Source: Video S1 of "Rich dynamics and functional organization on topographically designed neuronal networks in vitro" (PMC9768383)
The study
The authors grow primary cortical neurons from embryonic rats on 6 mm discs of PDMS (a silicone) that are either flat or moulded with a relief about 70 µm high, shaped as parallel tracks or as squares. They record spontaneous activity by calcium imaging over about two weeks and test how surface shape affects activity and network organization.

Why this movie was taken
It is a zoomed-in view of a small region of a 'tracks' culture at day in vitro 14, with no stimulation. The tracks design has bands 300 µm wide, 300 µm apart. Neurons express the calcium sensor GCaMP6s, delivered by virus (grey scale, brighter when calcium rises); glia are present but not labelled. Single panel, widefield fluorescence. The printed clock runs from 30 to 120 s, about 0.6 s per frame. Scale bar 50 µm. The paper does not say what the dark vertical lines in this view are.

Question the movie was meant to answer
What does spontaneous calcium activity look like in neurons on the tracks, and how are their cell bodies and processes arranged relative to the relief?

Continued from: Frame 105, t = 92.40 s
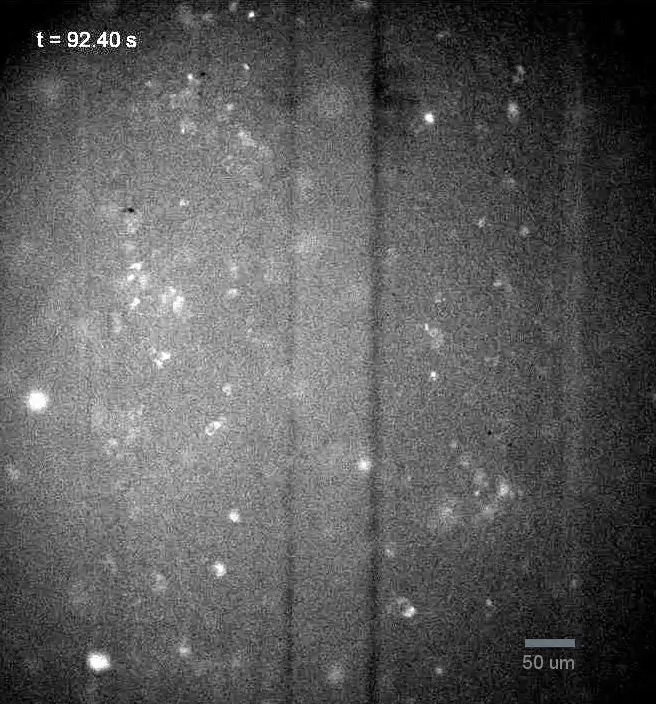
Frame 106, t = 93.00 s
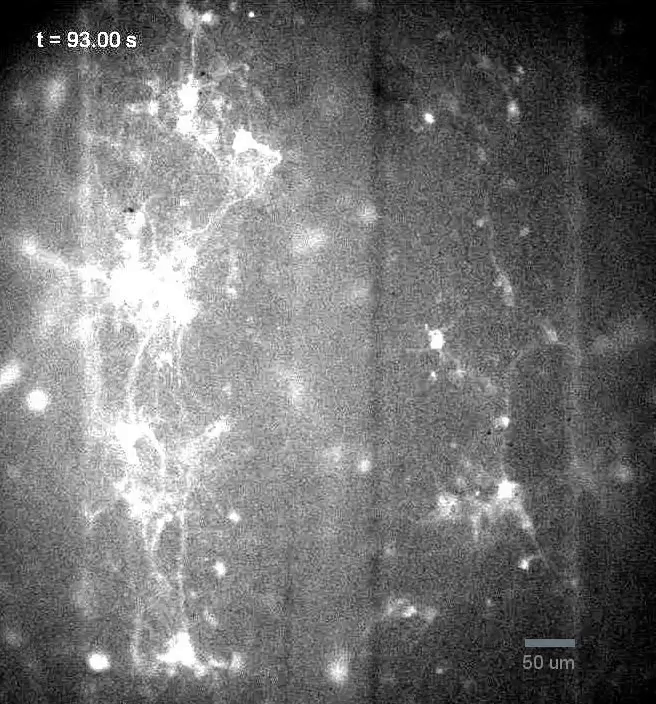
The network fires its sixth event, a large burst, jumping from rest to widespread activation within one 0.6 s frame, 19.2 s after the fifth onset. GCaMP6s saturates through the left clusters, including the tapering and speck neurons, and rises in blurred cells between the lines. Most right-hand cells join in the same frame, but the multipolar neuron and lower group respond more weakly, repeating the third burst's left bias. The left side may be better connected or more excitable; the right strip is also more dimly lit, which makes its responses look smaller. The longest silence preceding a large burst fits fuller recovery of synapses and excitability, though the third burst needed less time.

Calcium again reveals the arbors. The tapering neuron's process bends near the left line and a fine one continues obliquely toward the central cluster, strengthening the case for turning. The outer cluster cell's process runs out to a blurred, soma-like spot, and a right-strip process meets its outer edge with a blurred one beyond, perhaps a second crossing. Other long neurites run along the track. A blurred cell at the far outer side of the left strip responds more strongly than in the third burst, so even large bursts differ in membership. The brightest round bodies gain nothing beyond their surroundings.

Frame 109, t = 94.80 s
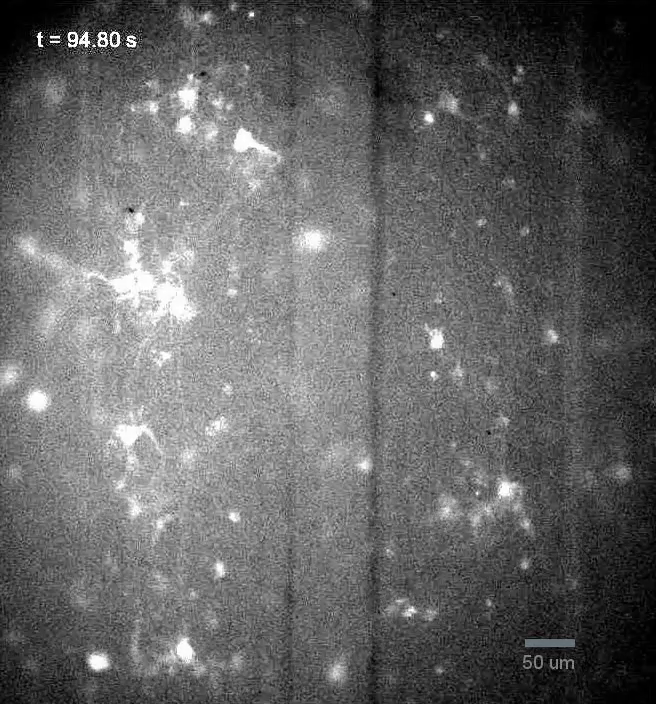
The sixth burst ends quickly and leaves the right-hand network only partly activated. By 93.6 s GCaMP6s is already falling in the left arbors, while a blurred cell between the lines, an upper right cell and one near the right strip's outer edge are still rising. Most right-hand sites respond, but at well under half of their third-burst amplitude; one soma of the lower group comes near saturation while the rest stay modest and fade by 94.8 s. The third burst kept building for about a second until both strips saturated, so 19 s of silence did not guarantee fuller activation. Recovery alone therefore explains burst size poorly, and drive to the right probably also depends on a few variable synaptic routes.

Fine neurites along the track lose most of their signal within about 2 s, but the tapering neuron and central cluster stay saturated. A blurred band along the left strip's outer edge fades with them, so it may include neurites following the relief, though scattered light is possible. The outer cluster cell's process keeps about half of its signal at 94.8 s, longer than a thin neurite of the same strip, as a thick dendrite might.

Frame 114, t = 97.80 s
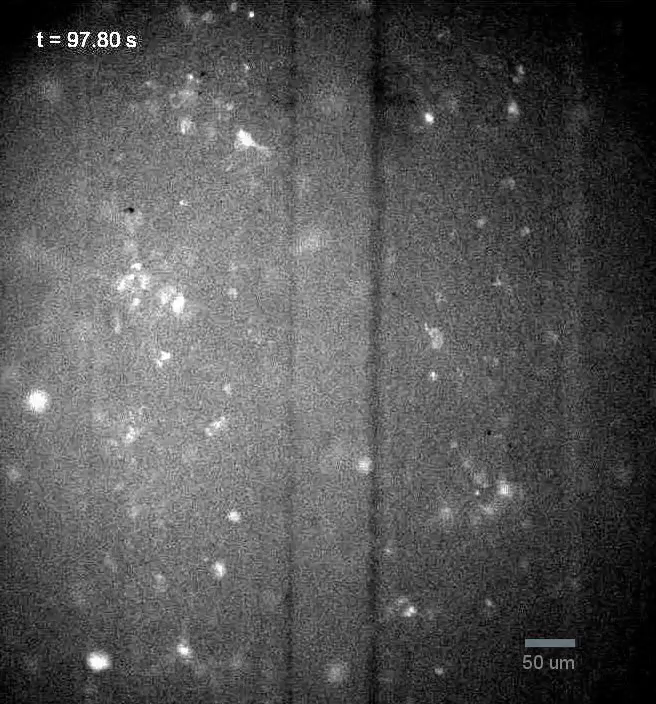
The neurons clear calcium from the sixth burst with no second volley: GCaMP6s falls smoothly in both strips and in the blurred cells between and beyond them. Recovery looks further along than at a similar delay after the third burst. About 5 s after this onset, the left multipolar neuron has lost its neurites and most of its somatic signal, and the lower right group is dim except for one soma. A shorter burst probably left a smaller calcium load.

The outer cluster cell's process and the blurred spot at its end fade together, almost gone by 97.2 s, well before the brightest cluster somata. This fits one continuous neurite clearing faster than cell bodies, but cannot show whether the spot is a second neuron.

The tapering neuron is again among the slowest, its soma still very bright at 97.8 s. Because this follows both small and large events, a trait of the cell, such as more sensor, stronger firing or slower extrusion, is the likeliest cause.

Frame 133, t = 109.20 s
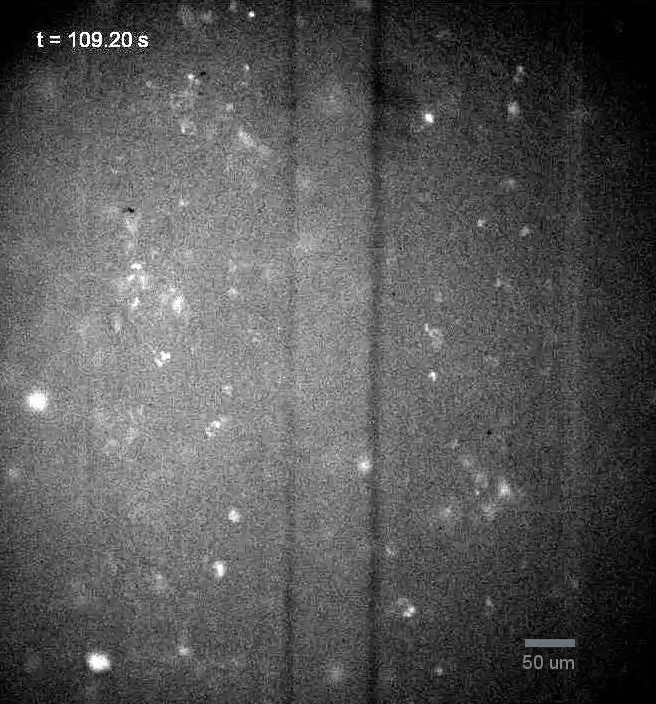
The network recovers from the sixth burst by about 101–102 s, then fires a seventh, small event between 102.6 and 103.2 s, which fades by 109.2 s. GCaMP6s jumps in the speck neuron and its short processes, the tapering neuron, a cell at the lower side of the central cluster, the bottom-left neuron, and blurred cells at the left dark line and beyond the left strip. The outer cluster cell's outward process lights up weakly. No cell of the right strip responds.

Like the fourth event, this small one followed a large burst by 10–11 s, which fits incomplete recovery limiting spread. The fifth, though, came as soon after the modest fourth, so a short gap of this length is not peculiar to large bursts.

The speck neuron's longest process, running toward the middle of the strip, ends near where the tapering neuron's oblique neurite arrived in earlier bursts, so the two cells may contact each other there. The tapering neuron now falls to half in about 2.4 s, much faster than after its earlier, stronger responses and no slower overall than the speck neuron, which outshines it at 105.6 s. Its slow recovery therefore depends on how hard it fires and is not a fixed trait of the cell.

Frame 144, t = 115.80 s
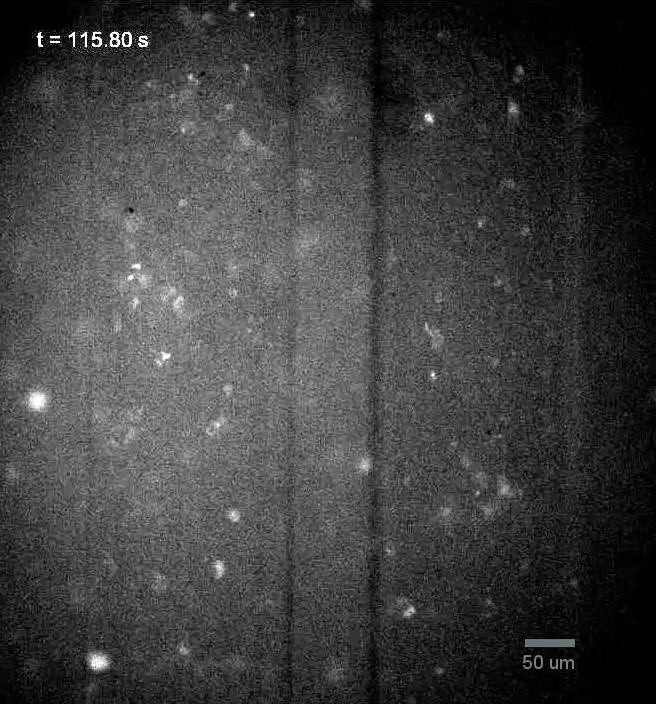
The network stays without a shared burst, but the neuron beside the dark speck fires nearly alone. Its GCaMP6s jumps between 109.2 and 109.8 s, has lost about two thirds by 111.6 s and is close to rest by 113 s. The tapering neuron, the central cluster and the right strip show no matching jump; only the bottom-left neuron may rise faintly. The brightest part of the soma reaches the display limit, so this was a substantial train of spikes in one cell, not a weak one.

This cell has joined every shared event so far, so it is probably very excitable or well connected. Its failure to recruit visible neighbours fits the idea that ignition needs several cells to fire together, perhaps with synapses still recovering. Input from unlabelled neurons or those outside the view could also have driven it.

By 115.8 s the haze dims across the field, including between the lines and in the bodies that never respond, without a matching change in the neurons relative to it. That is probably illumination or display and not calcium.

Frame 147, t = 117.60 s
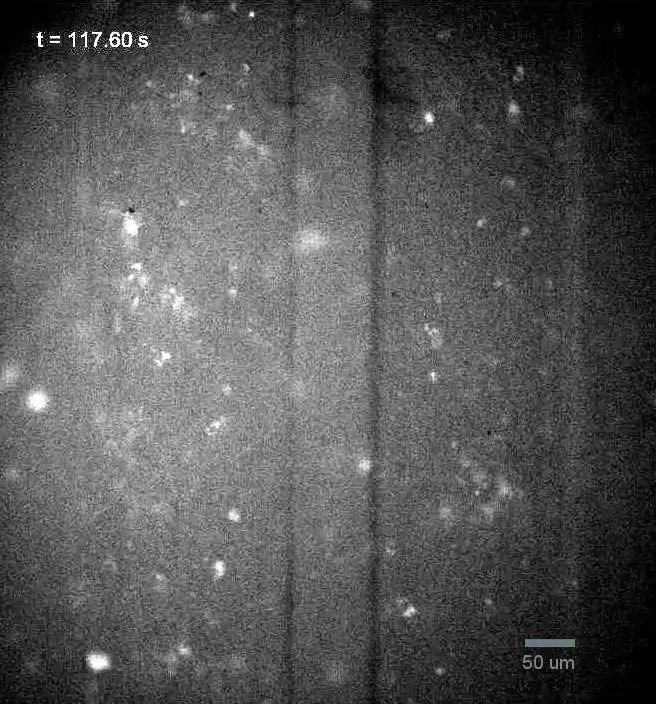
The network fires its eighth event between 116.4 and 117.0 s, another small one, about 14 s after the seventh. GCaMP6s jumps to saturation in the neuron beside the dark speck, rises strongly in a blurred cell between the lines and another beyond the left strip, and rises in the bottom-left neuron and in a cell at the lower side of the central cluster. The tapering neuron brightens only slightly, and no cell of the right strip responds convincingly. The speck neuron, nearly alone a few seconds ago, now fires with partners, so its activity can coincide with a shared event, though it need not have triggered it.

A faint curved neurite low in the left strip appears at 117.0 s and is nearly gone by 117.6 s, while the speck soma stays bright, again fitting faster clearance in thin processes. A similar neurite lit up in the second event, as did several of the cells active now, so the small events may reuse part of the same circuit.

The haze also rises from 116.4 s, but equally around unresponsive bodies, so it is probably a field-wide change and says little about the neurons.

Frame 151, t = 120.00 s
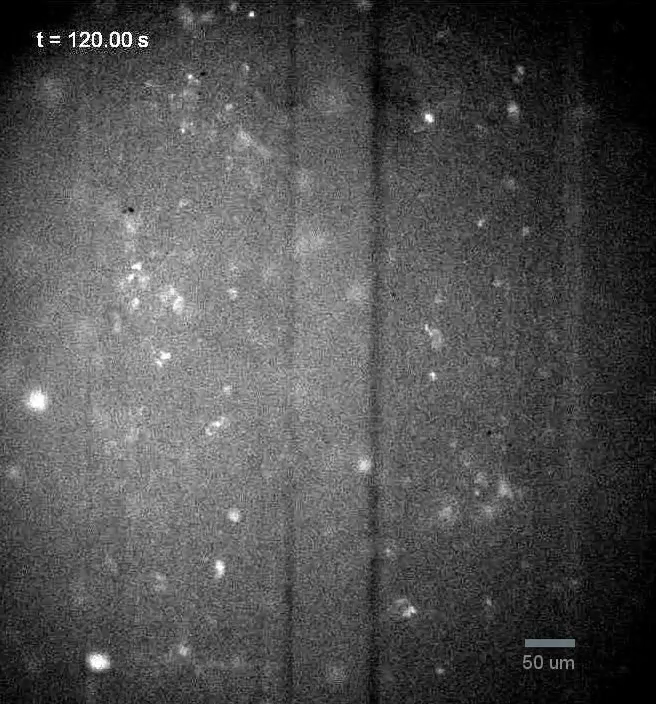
The network recovers from its eighth event, and the clip ends without another shared burst. The neuron beside the dark speck loses GCaMP6s signal gradually from 117.6 s and is nearly at rest by 120.0 s. The blurred cell beyond the left strip is mostly faded by 118.8 s, and the one between the lines peaks a frame later and fades more slowly. Calcium clearance and sensor unbinding probably set these rates, with load differing between cells. In the last frame, another blurred cell between the lines, close to the right-hand one, and a cell at the top of the left strip brighten. That could be sparse spiking or the start of another event, but one frame cannot tell.

Across 90 s, this small region shows eight shared events. The seven recorded onsets are 10–14 s apart except for one gap of 19 s. Two were large, and smaller ones mainly recruited the left strip. The largest span both lines, so they do not isolate the network. Neurites run along the tracks, along the edges and obliquely, with turning and crossing at the edges likely but unproven. The brightest round bodies and angular clumps never responded beyond their surroundings, so they are probably unhealthy cells or autofluorescent debris.

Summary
This two-week-old network of cortical neurons is mostly quiet, broken by brief shared firing. Recurrent excitation probably recruits the cells, and synaptic depression, inhibition and potassium currents probably end each event. GCaMP6s reports the calcium rise and its slower clearance. The movie shows eight shared events: one already decaying at 30 s, then onsets at 39.0, 52.2, 63.0, 73.8, 93.0, 103.2 and 117.0 s. Two were large. The third began on the left at 52.2 s, reached cells on both sides of the dark lines by 52.8 s, recruited the right strip fully by 53.4 s and was fading in many cells by 55.2 s. The sixth, at 93.0 s, engaged most right-hand cells too, but at well under half of their third-burst amplitude. The fourth and fifth took in much of the left strip and a few right-hand cells; the second, seventh and eighth stayed left of or between the lines. Neurites generally cleared before somata. The tapering neuron recovered slowly after strong responses but quickly after the small seventh event. The speck neuron joined every event and fired nearly alone at 109.8 s. Field-wide haze steps, such as the one at 87 s, raise unresponsive bodies as well and are not network activity.

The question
The movie answers this partly. Activity is answered clearly: shared events of variable size, 10–14 s apart except for one 19 s gap, with occasional single-cell transients (79.2 and 109.8 s), and the largest spanning both dark lines (52.2–55.2 and 93.0–94.8 s). Arrangement is answered less well. At 54.6 s, sharp somata cluster in two strips, with blurred cells between and beyond them, suggesting two heights. In the same study's squares movie, similar dark rims outline blocks whose cells are also blurred, so the lines are very probably relief edges. Long neurites run along the tracks, others obliquely. One bends near the left line (73.8 and 93.0 s), others reach the right line and seem to continue along it (63.6–64.8 and 73.8 s), and another runs outward into blur (54.6, 75.0 and 94.8 s), probably crossing a step. Neurites often follow the contour of such silicone patterns, with separate populations on the top and bottom levels (PMC12339894). The strips are about 200 µm wide and 85 µm apart, a repeat of about 290 µm, which does not match the stated 300 µm bands and gaps but is close to the banding of about 320 µm in the study's whole-culture movie. No flat control is in view here, so the relief's effect cannot be judged.

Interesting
1. The left strip leads or dominates most shared events, and in the third the right was fully recruited about 1.2 s late. That is slow: bursts in the study's flat cultures cross 6 mm in 0.2–0.3 s, and coupled cortical clusters show average delays up to about 200 ms (PMC4841573). Weak links across the step, with slow recruitment inside each group, could explain it, or more excitable cells on the left. Moderately sure of the bias, although the right strip is also dimmer; unsure of the cause, as few events were seen. Test with longer, faster imaging, optogenetic stimulation of each strip and cutting the processes between them.

2. Most events come 10–14 s after the last, whatever its size. The two large bursts followed gaps of 13 and 19 s, but a gap of 14 s gave a small event. Models of cortical cultures assign burst ending to fast synaptic depression and long silences to slower cellular adaptation (PMC3795681), so adaptation may set the minimum gap while chance ignition and routing set size. Low confidence. Test by relating event size to the preceding interval over hours, delivering paired stimuli and blocking adaptation currents.

3. The outer cluster cell's process repeatedly lights up into blur, while the tapering neuron's process bends at the line and others seem to run along the edge. Neurites may differ in whether they climb, turn at or follow an edge. Moderate confidence in the paths, low in the cause, since light scattered at the step could mimic part of the edge signal. Test with confocal stacks using dendrite and axon markers, varying relief height.

